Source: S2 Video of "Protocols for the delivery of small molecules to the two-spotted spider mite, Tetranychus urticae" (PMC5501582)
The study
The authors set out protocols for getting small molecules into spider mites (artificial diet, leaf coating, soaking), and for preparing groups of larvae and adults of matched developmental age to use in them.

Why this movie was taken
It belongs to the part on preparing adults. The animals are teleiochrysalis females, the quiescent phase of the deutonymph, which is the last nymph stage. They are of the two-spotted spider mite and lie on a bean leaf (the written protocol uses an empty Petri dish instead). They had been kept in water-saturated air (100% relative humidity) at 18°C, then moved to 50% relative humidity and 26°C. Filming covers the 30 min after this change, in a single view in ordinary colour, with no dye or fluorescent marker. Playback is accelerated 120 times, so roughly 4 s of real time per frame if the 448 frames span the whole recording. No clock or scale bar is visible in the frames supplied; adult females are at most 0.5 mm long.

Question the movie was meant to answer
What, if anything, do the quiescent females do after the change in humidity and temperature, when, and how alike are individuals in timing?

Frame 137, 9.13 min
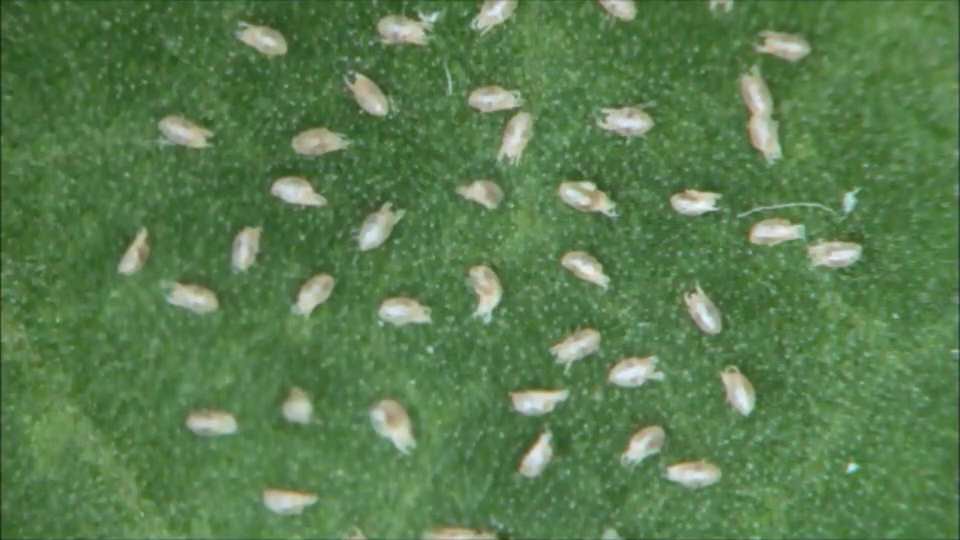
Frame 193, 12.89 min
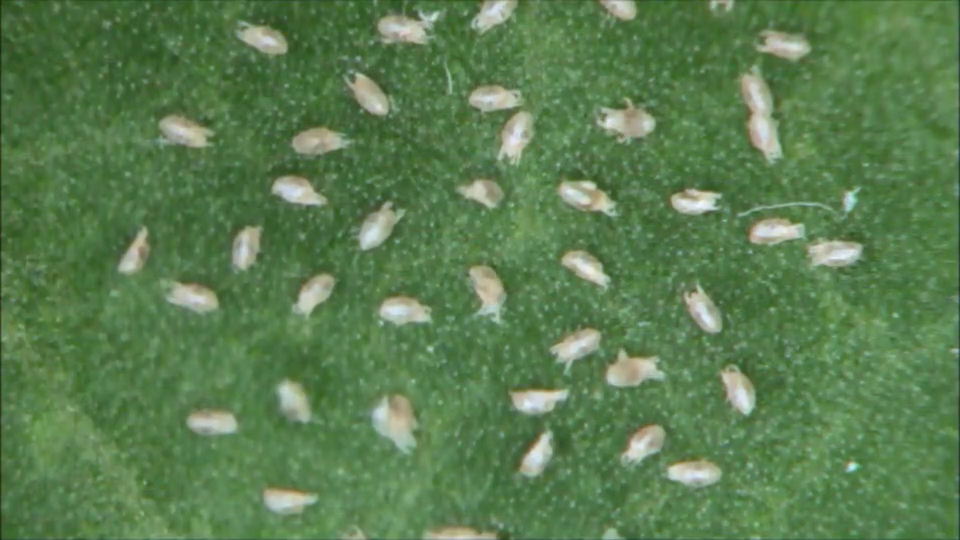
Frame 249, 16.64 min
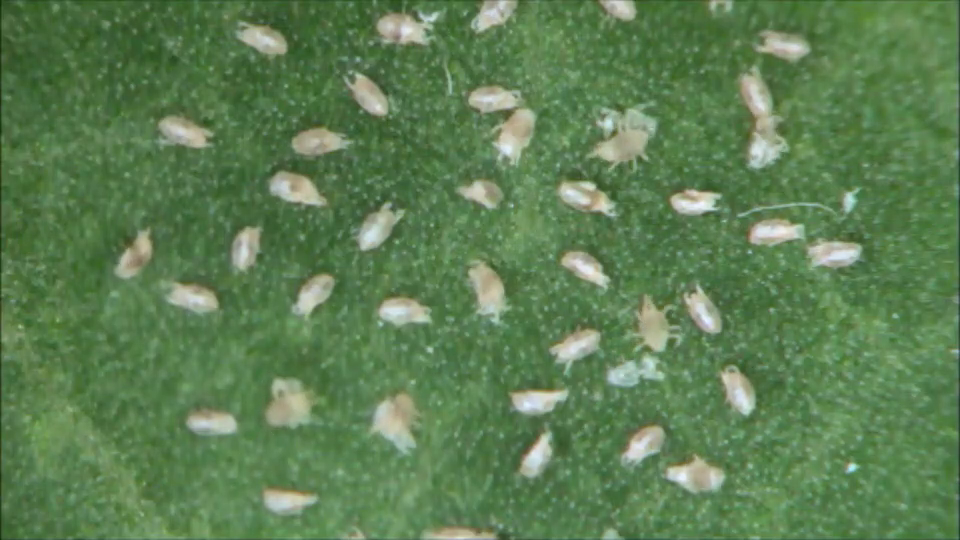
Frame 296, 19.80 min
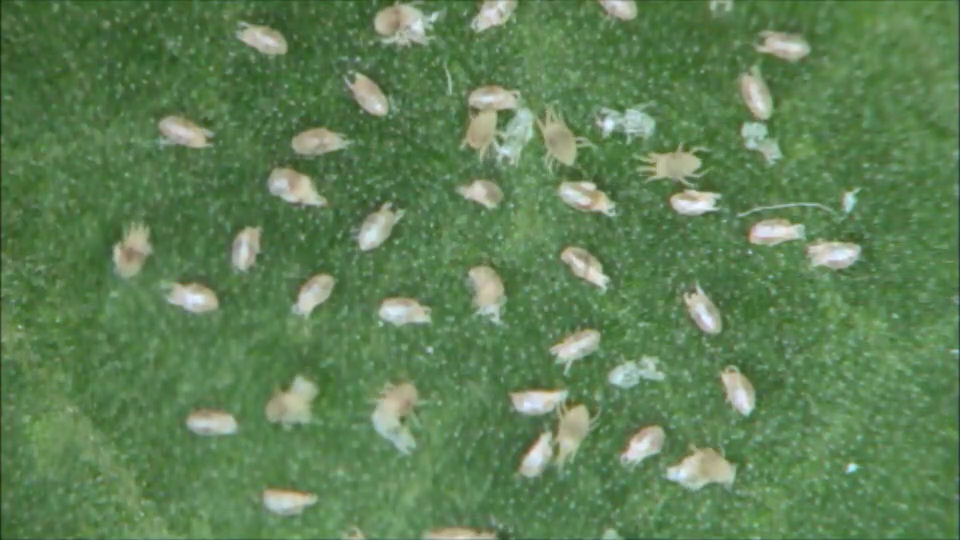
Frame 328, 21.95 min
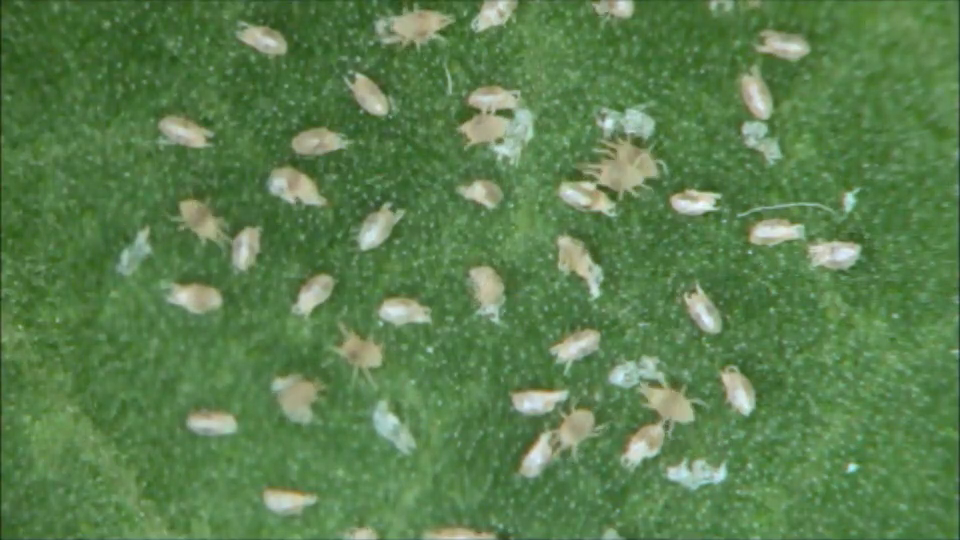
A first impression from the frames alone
The silvery old skin brightens for one to three minutes before the line across the back opens. Frames: many responders turn whiter before the dark line or tan band appears, while nearby intact females under the same light do not; my earlier tally was 13 of 18 timed responders against none of nine intact ones. Known: air between the old and new cuticle gives late pharate adults their silvery look, and this air appears well before ecdysis. Inference: a second, short-term widening of the air gap, as the adult shrinks back or pumps fluid, may just precede cracking and would predict who splits next. Alternatives: the straining body tilts toward the light, or drying makes the skin more reflective.

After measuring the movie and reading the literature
Moulting mites whiten minutes before their skin splits
In 16 of 19 spider mites timed, the silvery back turned whiter in the three minutes before the old skin cracked, usually while the waist bulged, and neighbours that stayed closed almost never did so.

Female spider mites about to become adult lie inside their last nymphal skin, silvery because air lies behind it. The first reader noticed that many become whiter just before the skin opens, and guessed that the air gap widens a second time.

Two things limit the answer. The gap cannot be resolved in this single top view, so the guess is untested. And a test of whether bulging comes before whitening did not settle it: with a width measure that depends little on brightness, width led in 8 or 9 of 14 animals and brightness in 4 or 5.

The whitening itself is real. Of 40 outlined animals, 19 were timed to a crack. Sixteen of these 19 rose by more than 6 grey levels in the three minutes before it; closed neighbours did so in 0.6% of matched windows. The three others lie on their side or obliquely, so viewing angle matters. These crack times were set knowing the outcome. An alarm blind to outcome preceded the crack in 15 of 19, and fired in 4 of 19 closed animals: two as a walking adult moved off, one cut by the frame edge, and one genuine late whitening with no crack before the movie ended. The lead is mostly one to three minutes but reaches about seven in two animals, and animal 1 was silver long before its band showed.

Bulging of the waist accompanies the whitening in many animals. Growth in width exceeded every closed animal in 8 of 14 responders, but four that whitened showed no clear growth. Tilt is unlikely as the main cause because 11 of 14 bodies brightened with almost no pixel darkening; displacement contributes in the other three. Drying turned wet-looking animals silvery in the first two minutes, but closed neighbours had no later rise. The added light has about the colour of ordinary sheen, which fits either reshaped skin or a thicker gap.

I think reshaping of air-backed skin by the bulging female is most likely, at about even odds, with a thicker gap next.

In the source paper I read the moulting passages and opened Figs 2 and 3, S1 Fig and S1 Table; emergence is counted, the sequence is not described. The nearest paper, PMC10391926, already gives silver, air, bulge and cross-line. What remains new is a measured last whitening in 16 of 19 animals of one movie. Neither other movie shows moulting.

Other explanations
(a) The air gap itself thickens again: about 30%. For: white appears where the skin then cracks; 33 whitens before it widens by either measure and 21, 35, 40 whiten with no clear widening. Against or neutral: gap not resolved; colour does not discriminate.
(b) Late primary silvering, not a second stage: about 10% overall, but likely for 1, 13 and 33, which start tan or dull.
(c) Tilt toward the light as main cause: about 8%. In 11 of 14 animals at most 2% of body pixels darkened by more than 5; in 21, 35 and 40 it was 20-26%, so displacement contributes there. The non-whitening of side-lying 20, 22 and 31 shows that viewing angle matters.
(d) Drying: under 3% for the pre-crack rise. Wet-looking 17 and 19 turned silvery in the first 30 frames, but closed neighbours had no later rise in matched windows.
(e) Camera or compression: under 1%.
(f) Shrinking back from the skin: not supported; no outline narrowed beyond what closed animals did.

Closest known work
PMC10391926 (opened), same species and stage: females look silvery from about 2 h before ecdysis because air fills the gap between old and new skin; cracking shows as a cross-line in the middle of the back; male drumming 'may function to stimulate the female to bulge and start cracking the exuvia'. Same: silver, air, bulge, crack. Left as new: a measured further whitening within the silvery phase, minutes before the crack. Its videos could not be checked and may show it.
PMC3742417 (opened): silver-like look means moult within a few hours; no last-minute change.
PMC8397179 (opened): no match for the terms.
PMC6288263 (abstract only): swelling at isopod moult.
Older print work outside PubMed Central was not checked.

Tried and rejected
First segmentation lost silvery pixels. Ring-based swelling measure failed (AUC 0.67). Highlight and flank zones both rose in most animals, so zones did not separate causes. Colour of added light did not discriminate. Fast brightness-width coupling was too weak. My earlier claim that width begins at or before brightening in 12 of 13 animals is withdrawn: across thresholds red-channel width led in 10-11 of 14, red/green width in only 8-9 of 14, with brightness first in up to 5. The earlier 9-23% widening is partly inflated by whitening. Outcome-blind alarms at +4 are useless (10 of 19 closed animals fire). Animal 6 whitened but the movie ends before any crack.

